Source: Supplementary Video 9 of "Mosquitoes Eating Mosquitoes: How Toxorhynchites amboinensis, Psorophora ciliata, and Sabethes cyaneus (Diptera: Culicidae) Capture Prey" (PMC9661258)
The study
The authors use high-speed filming through a microscope or macro lens to work out how the larvae of three predatory mosquito species capture other mosquito larvae.

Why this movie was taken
It is one of two movies of Psorophora ciliata, an obligate predator. A last-instar (L4) Psorophora larva (the large animal at lower left) lies in water in a well slide. A live L4 Aedes larva (Ae. aegypti in the paper's figure), gripped by its anal papillae with jeweler's forceps (entering from the right), is held in front of it to induce a strike. Single panel, colour 16 mm film through a stereomicroscope at 0.75x, no stain or fluorescent marker. Head structures the paper names in this species include mandibles, antennae and lateral palatal brushes (LPBs). Filmed at 340 frames per second; the label says playback is slowed to 50%. Many file frames are repeats (about 330 of 1313 are distinct). No clock or scale bar.

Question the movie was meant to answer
Which parts of the predator's head and body move during a strike, how, and in what order, and what happens to the prey?

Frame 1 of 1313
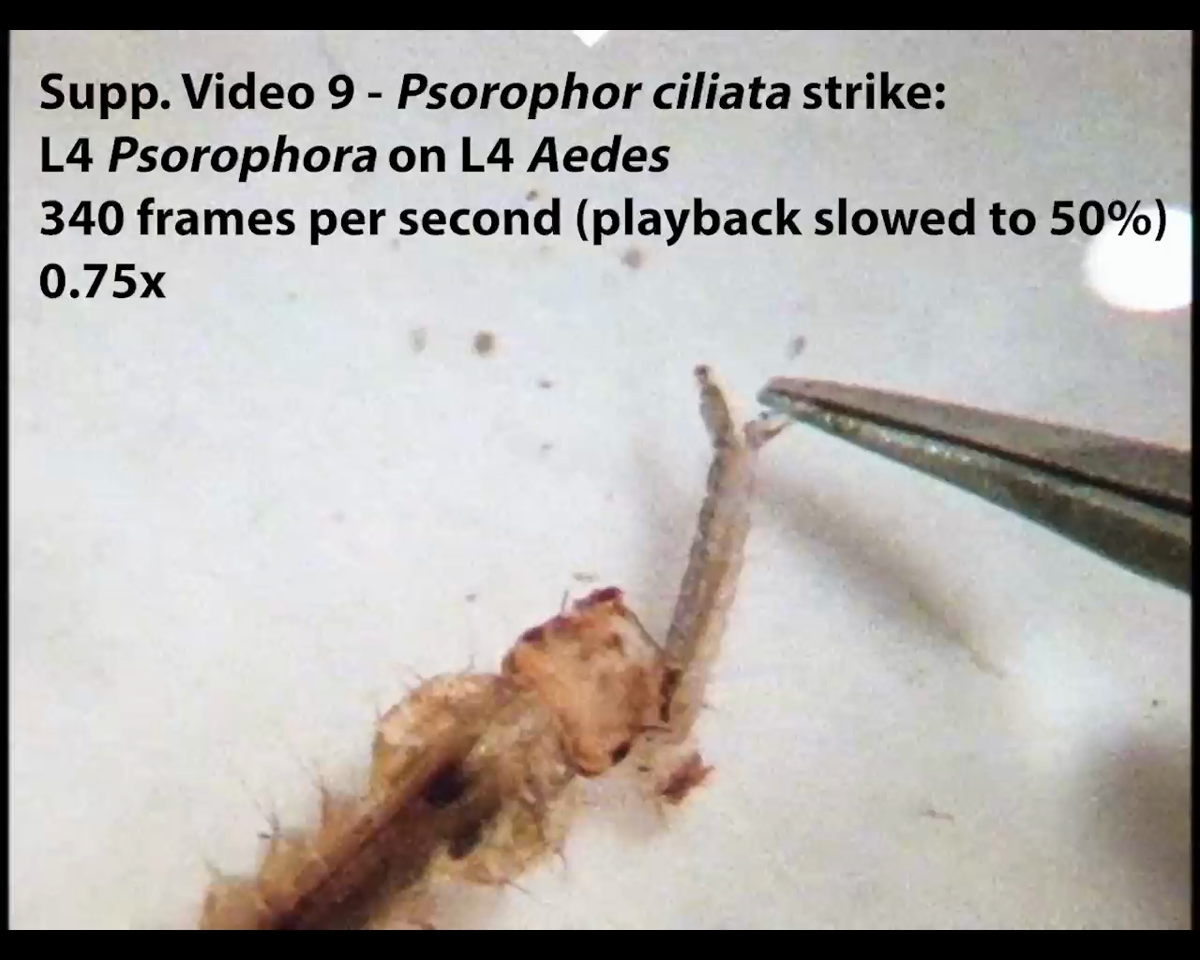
Two mosquito larvae are about to test a predatory strike. *Psorophora* is an obligate hunter: its hard, sclerotized head capsule carries mandibles, antennae and lateral palatal brushes (LPBs), joined by a flexible neck membrane to a broad, bristled thorax. In filter-feeding larvae the LPBs sweep particles toward the mouth; in predators they can help seize prey. Larvae have a hydrostatic skeleton, so squeezing the abdomen can push haemolymph forward. Other work suggests that such pressure helps launch the head while the mouthparts open. The movie asks whether neck extension, brush spreading and jaw closure occur here, and in what order.

The *Aedes* larva is tethered by its anal papillae, with its siphon branching free beside the forceps. Its slender trunk crosses the front of the predator's head, and the reddish-brown piece beyond is probably its head. The prey is therefore already within reach, close enough for touch or water movement to act as a trigger, though a still cannot show which cue matters.

The predator's head sits close to its thorax, with no long stretch of neck exposed. A short dark bar at each front corner, beside a thin antenna, is probably a folded LPB laid back along the head; the nearer bar overlaps the prey's trunk, so brush and prey may already touch. That fits a loaded pre-strike posture, but the mandibles are not visible, so an early grip cannot be excluded.

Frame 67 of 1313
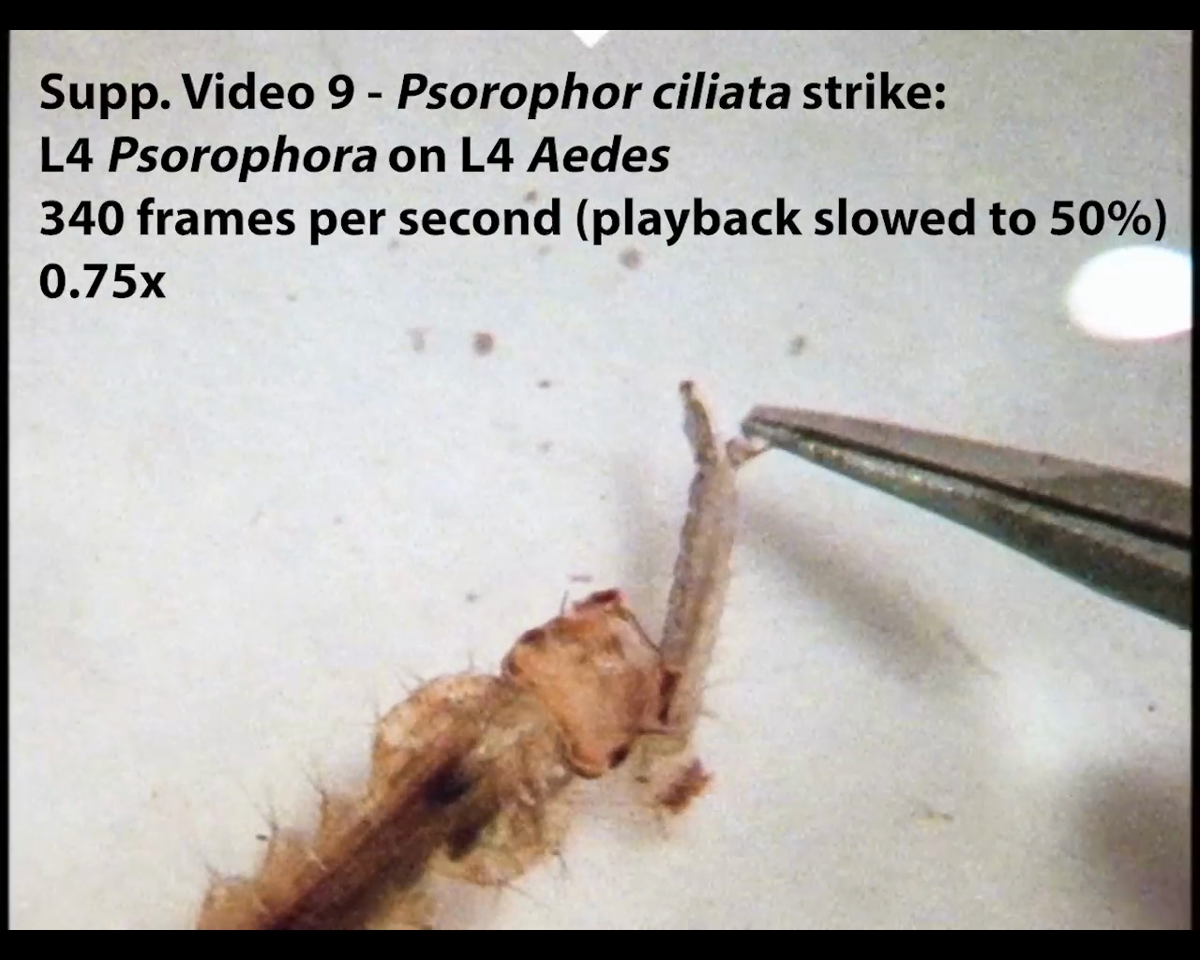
The predator is still holding its strike. Over roughly 50 ms (if the distinct frames are evenly spread), the *Psorophora* head stays close against the thorax, with no lengthening of the neck, no flared LPBs and no visible swelling or shortening of the thorax. Any rise in haemolymph pressure has therefore not yet moved the head, though muscles could be tensing without showing it.

The prey's movement looks imposed from outside. The forceps ease its tail end toward the predator, and the siphon and rear abdomen travel with them, while the front of its body, beside the predator's head, shifts much less. The *Aedes* trunk stays nearly straight, without the sideways lashing of an escape response. This small displacement probably adds touch or water-flow stimulation to the predator's head bristles and antennae, but it has not released a strike so far. The lagging front end could suggest an early grip, yet a tethered body pivoting or resting against the head would look the same.

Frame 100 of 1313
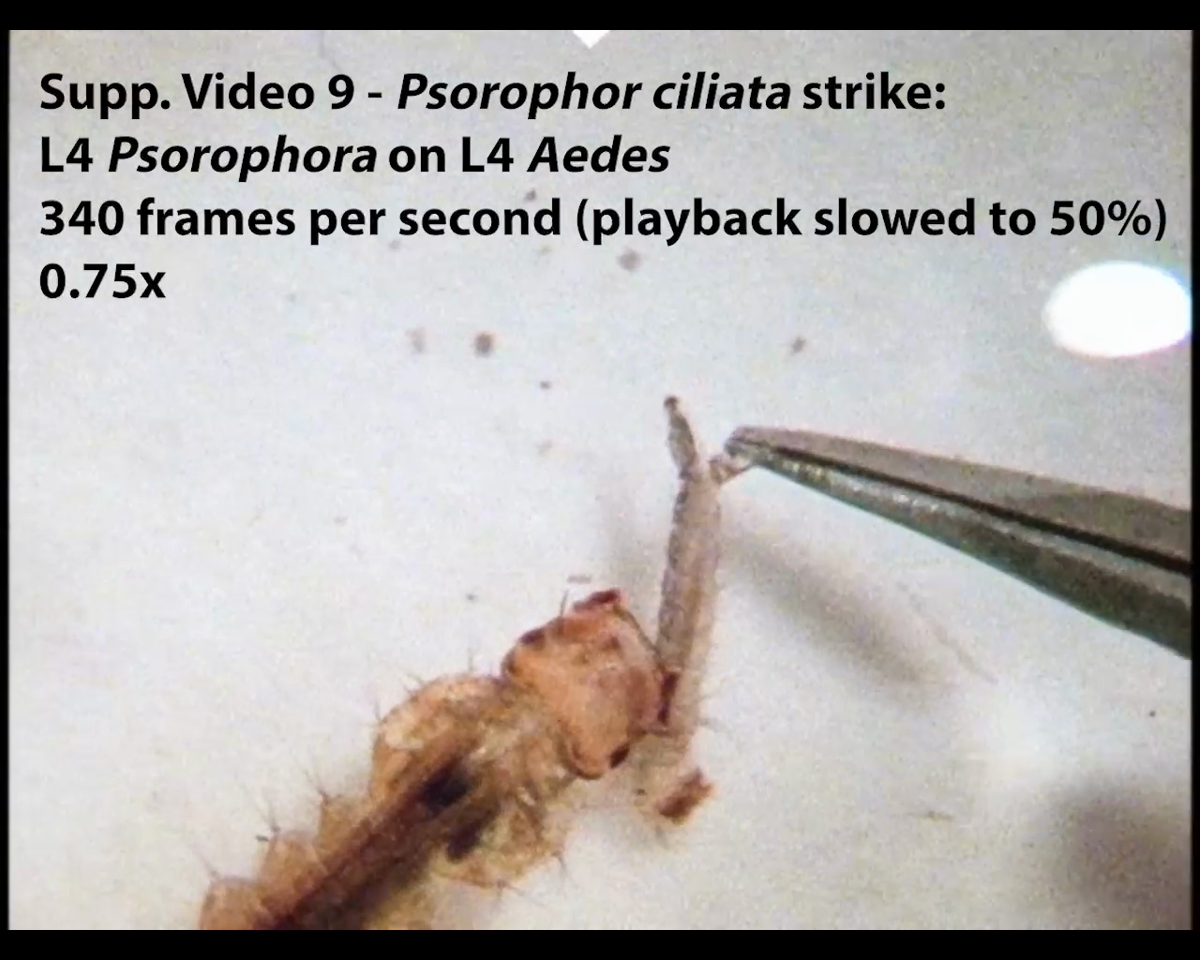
The *Psorophora* larva still withholds its strike. Over roughly another 25 ms (if the distinct frames are evenly spread), its head, neck and thorax keep the same outline and position. Any build-up of pressure or muscle tension is therefore still not visible as movement.

The *Aedes* larva is again carried by the forceps: its siphon and rear abdomen swing toward the predator, and its trunk tilts without bending into an escape lash. Its presumed head also slips slightly forward along the body axis while the predator's head stays still. That small slide weakens the earlier suggestion that the front end was already gripped, although a loose hold or soft tissue giving way could still allow it. The prey is probably brushing past bristles or antennae at the front of the predator's head. If so, sustained proximity and slow drift have not yet been enough to release the strike, or the response is still in its sensory and motor delay.

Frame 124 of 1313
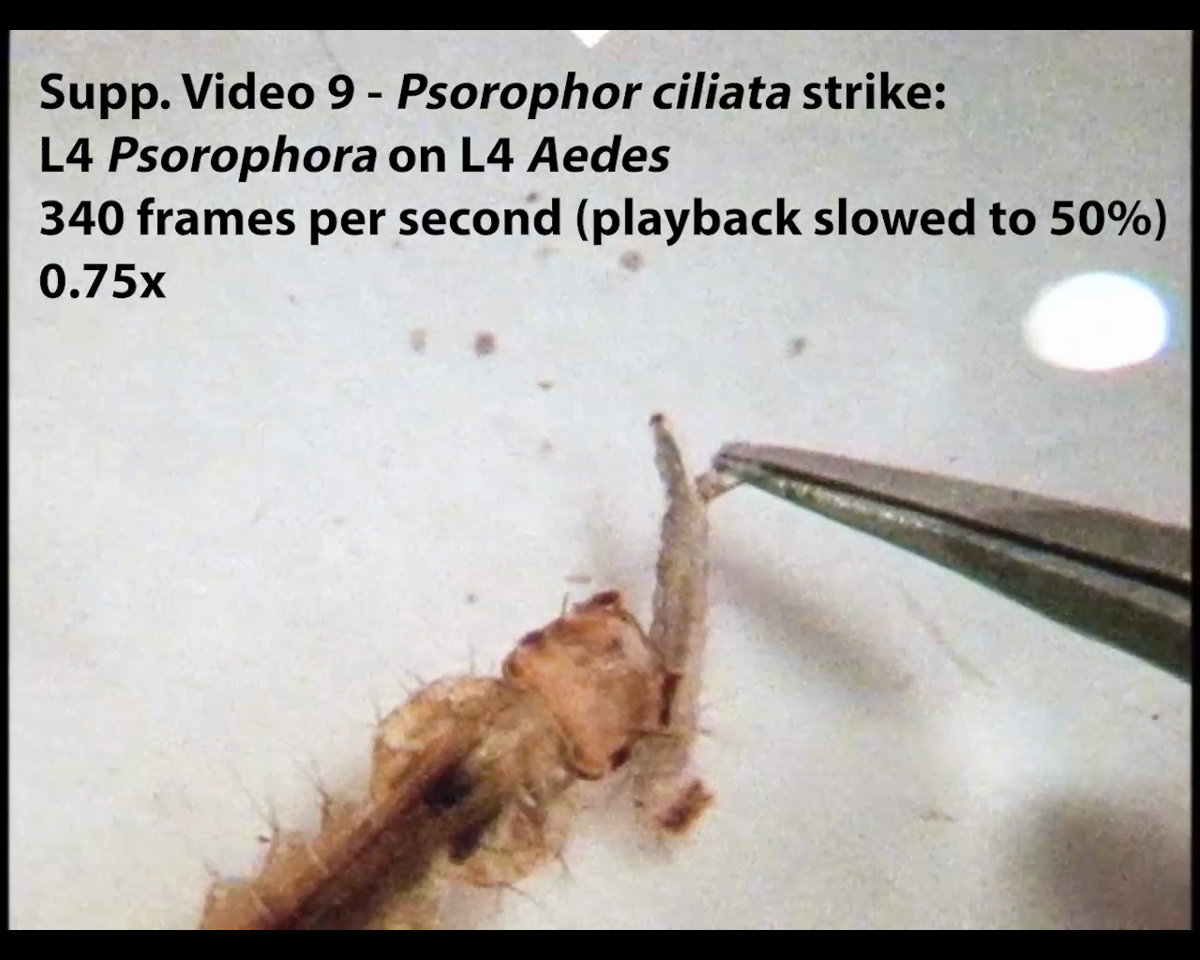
The *Psorophora* larva has still not launched its strike. Over about 18 ms more (if the distinct frames are evenly spread), its head capsule stays seated against the thorax, the neck does not lengthen, and no LPBs flare from the front of the head. The thorax also keeps its outline, so nothing here shows pressure building, although a small rise inside a stiff body wall could go unseen.

The *Aedes* larva keeps moving passively and steadily with the forceps. Its siphon and rear abdomen shift toward the predator, while its presumed head slides slightly farther forward past the predator's still head. This continued slide makes a firm grip less likely. The prey's trunk stays nearly straight, with no escape lash, so any water movement reaching the predator's sensory bristles is probably gentle and slow. That may be a weak trigger compared with sudden contact or wriggling, but the frames cannot separate an unmet threshold from a response delay.

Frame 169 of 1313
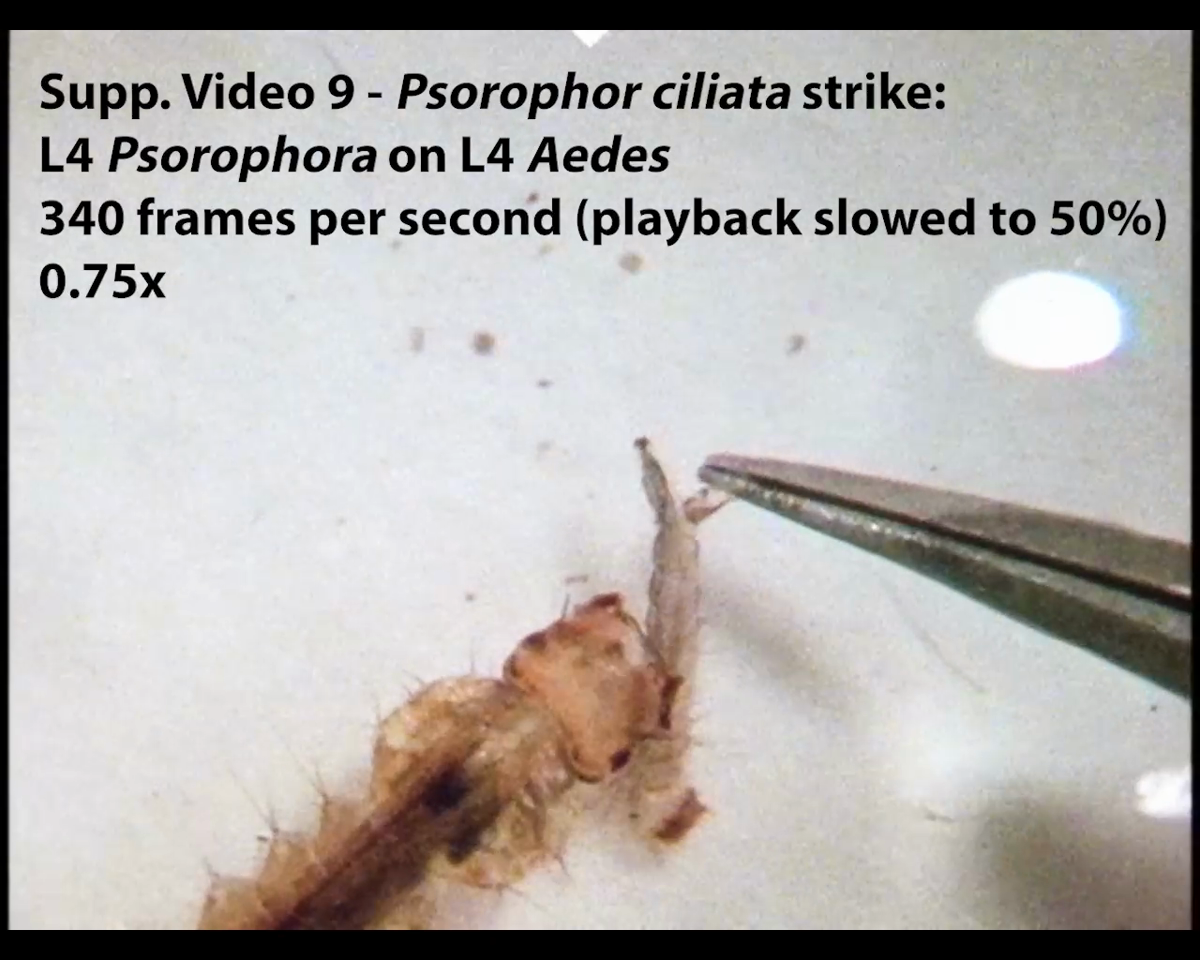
The *Psorophora* larva still holds back. Over roughly 33 ms more (if the distinct frames are evenly spread), its head capsule keeps the same position and angle on the thorax, the neck membrane stays short, and no LPBs fan out. The visible thorax neither swells nor shortens, so there is still no outward sign of haemolymph being driven forward.

The forceps keep pushing the *Aedes* larva headward and toward the predator. Its siphon and rear abdomen travel farther than its presumed head, so the visible body shortens slightly. The soft trunk is probably compressing a little or tilting in depth, perhaps because it rubs against the predator's head. A loose hold by hidden mouthparts would also slow the front end, but the prey's head still creeps forward, which argues against a firm grip. The prey shows no escape lash, so contact, if present, remains slow and steady. That makes it less likely that proximity alone triggers an immediate strike.

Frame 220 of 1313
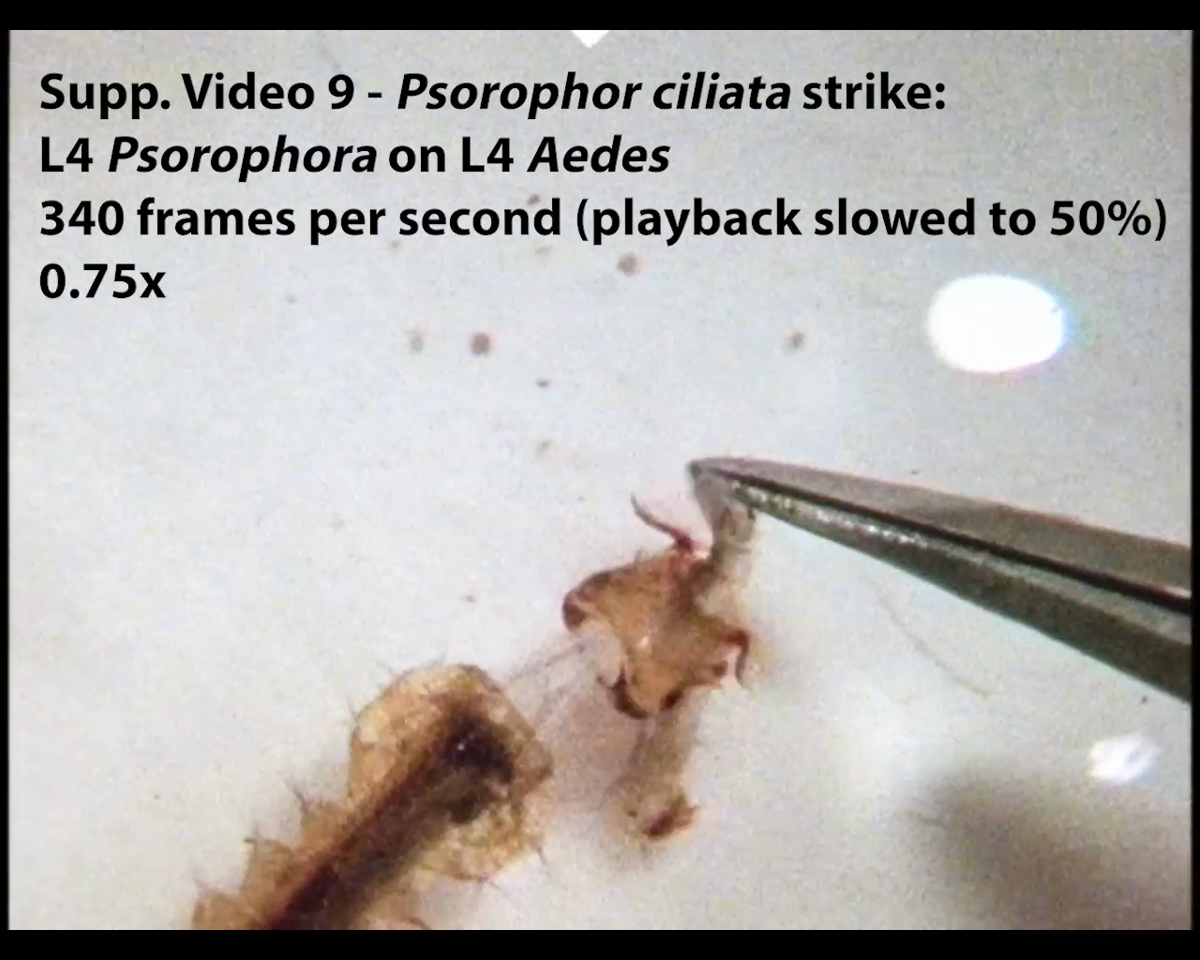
The *Psorophora* larva has struck. Reddish-brown bars at both front corners of its head, probably the folded LPBs, begin to swing outward while the head is still seated, one exposed frame before it moves. Over about 9 ms (if the distinct frames are evenly spread), the head shoots forward and the bars open into wide, curved arms. Brush opening therefore starts before the launch and continues with it.

The neck membrane stretches into a translucent cone more than half a head long, with most of the extension done in the first 6 ms and little added once it is out. So fast a rise fits haemolymph pressure suddenly unfolding a slack membrane. Dark gut contents shift toward the neck relative to the thorax, probably carried with the fluid or drawn along by the head. The thorax first recoils backward, then swings sideways, and the part of the abdomen in view recoils with it. Neither the thorax nor that part of the abdomen visibly narrows, so the squeeze that could supply the pressure is not seen.

The *Aedes* larva's rear is shoved and bent against the forceps while its presumed head hardly moves. The arms are still spread, so mandible closure cannot be confirmed. No prey lash preceded launch, so slow contact may have been enough.

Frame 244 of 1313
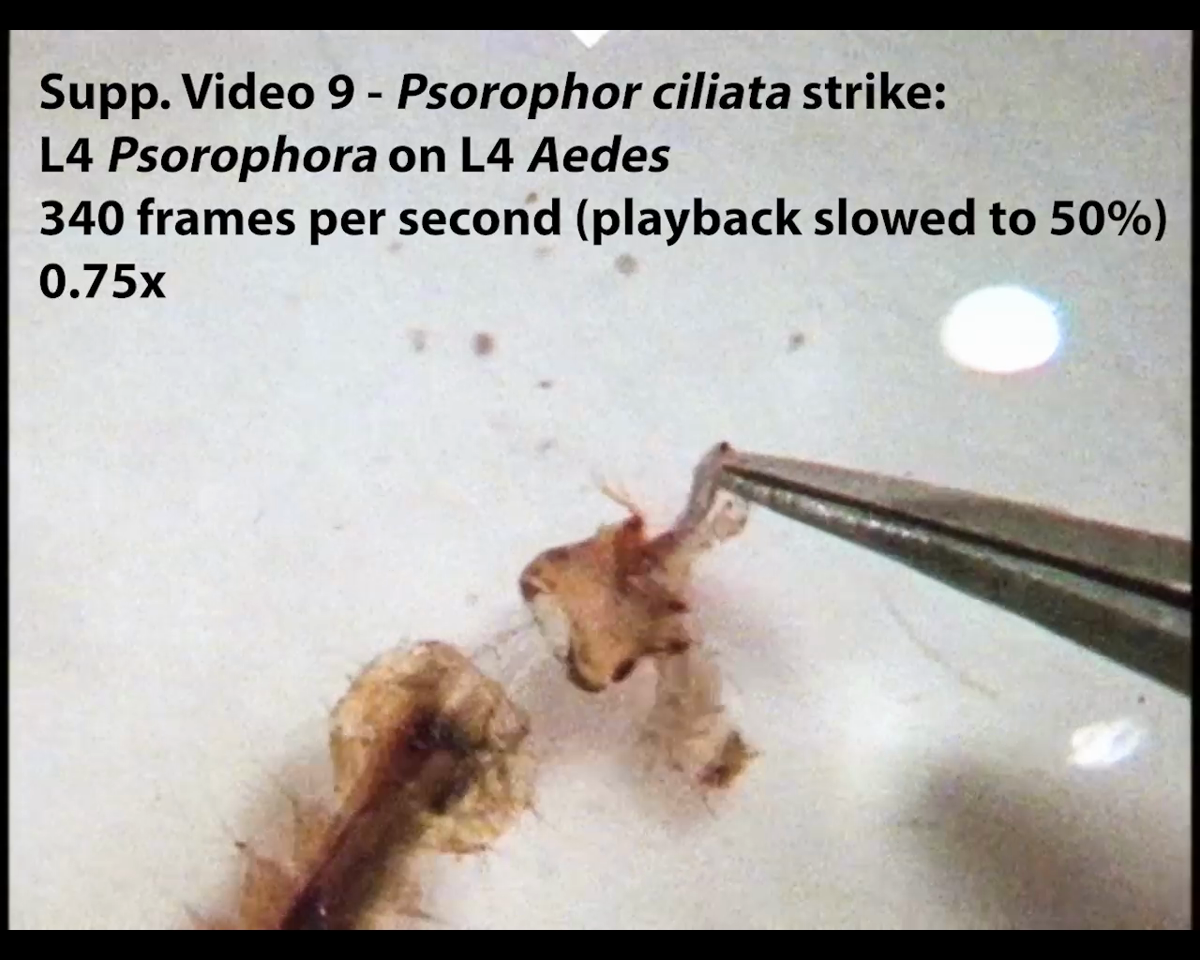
The *Psorophora* larva moves from lunging to grasping over about 18 ms (if the distinct frames are evenly spread). Its wide arms fold back toward the front of the head: the far one separates into fine filaments, and the hooked one near the prey's front half shortens to blunt points. The filaments support the identification of LPBs. Muscles probably close the brushes, sweeping the *Aedes* trunk toward the mandibles, but the jaws cannot be distinguished clearly enough to confirm a bite.

Brush folding starts while the neck is fully out. About a third of the way through, the head begins to draw back and the thorax retreats with it, but the head moves farther, so the neck gives up roughly a fifth to a quarter of its extension. Grasping therefore begins before retraction and then overlaps its start. Haemolymph pressure is probably still holding most of the neck out, and the backward drift could be recoil, a fall in pressure or the start of a pull.

The prey's rear, bent at impact, now straightens between forceps and predator as its presumed head swings forward. That fits a trunk held and pivoting at mid-body, although flow from the lunge or a prey flexion could contribute.

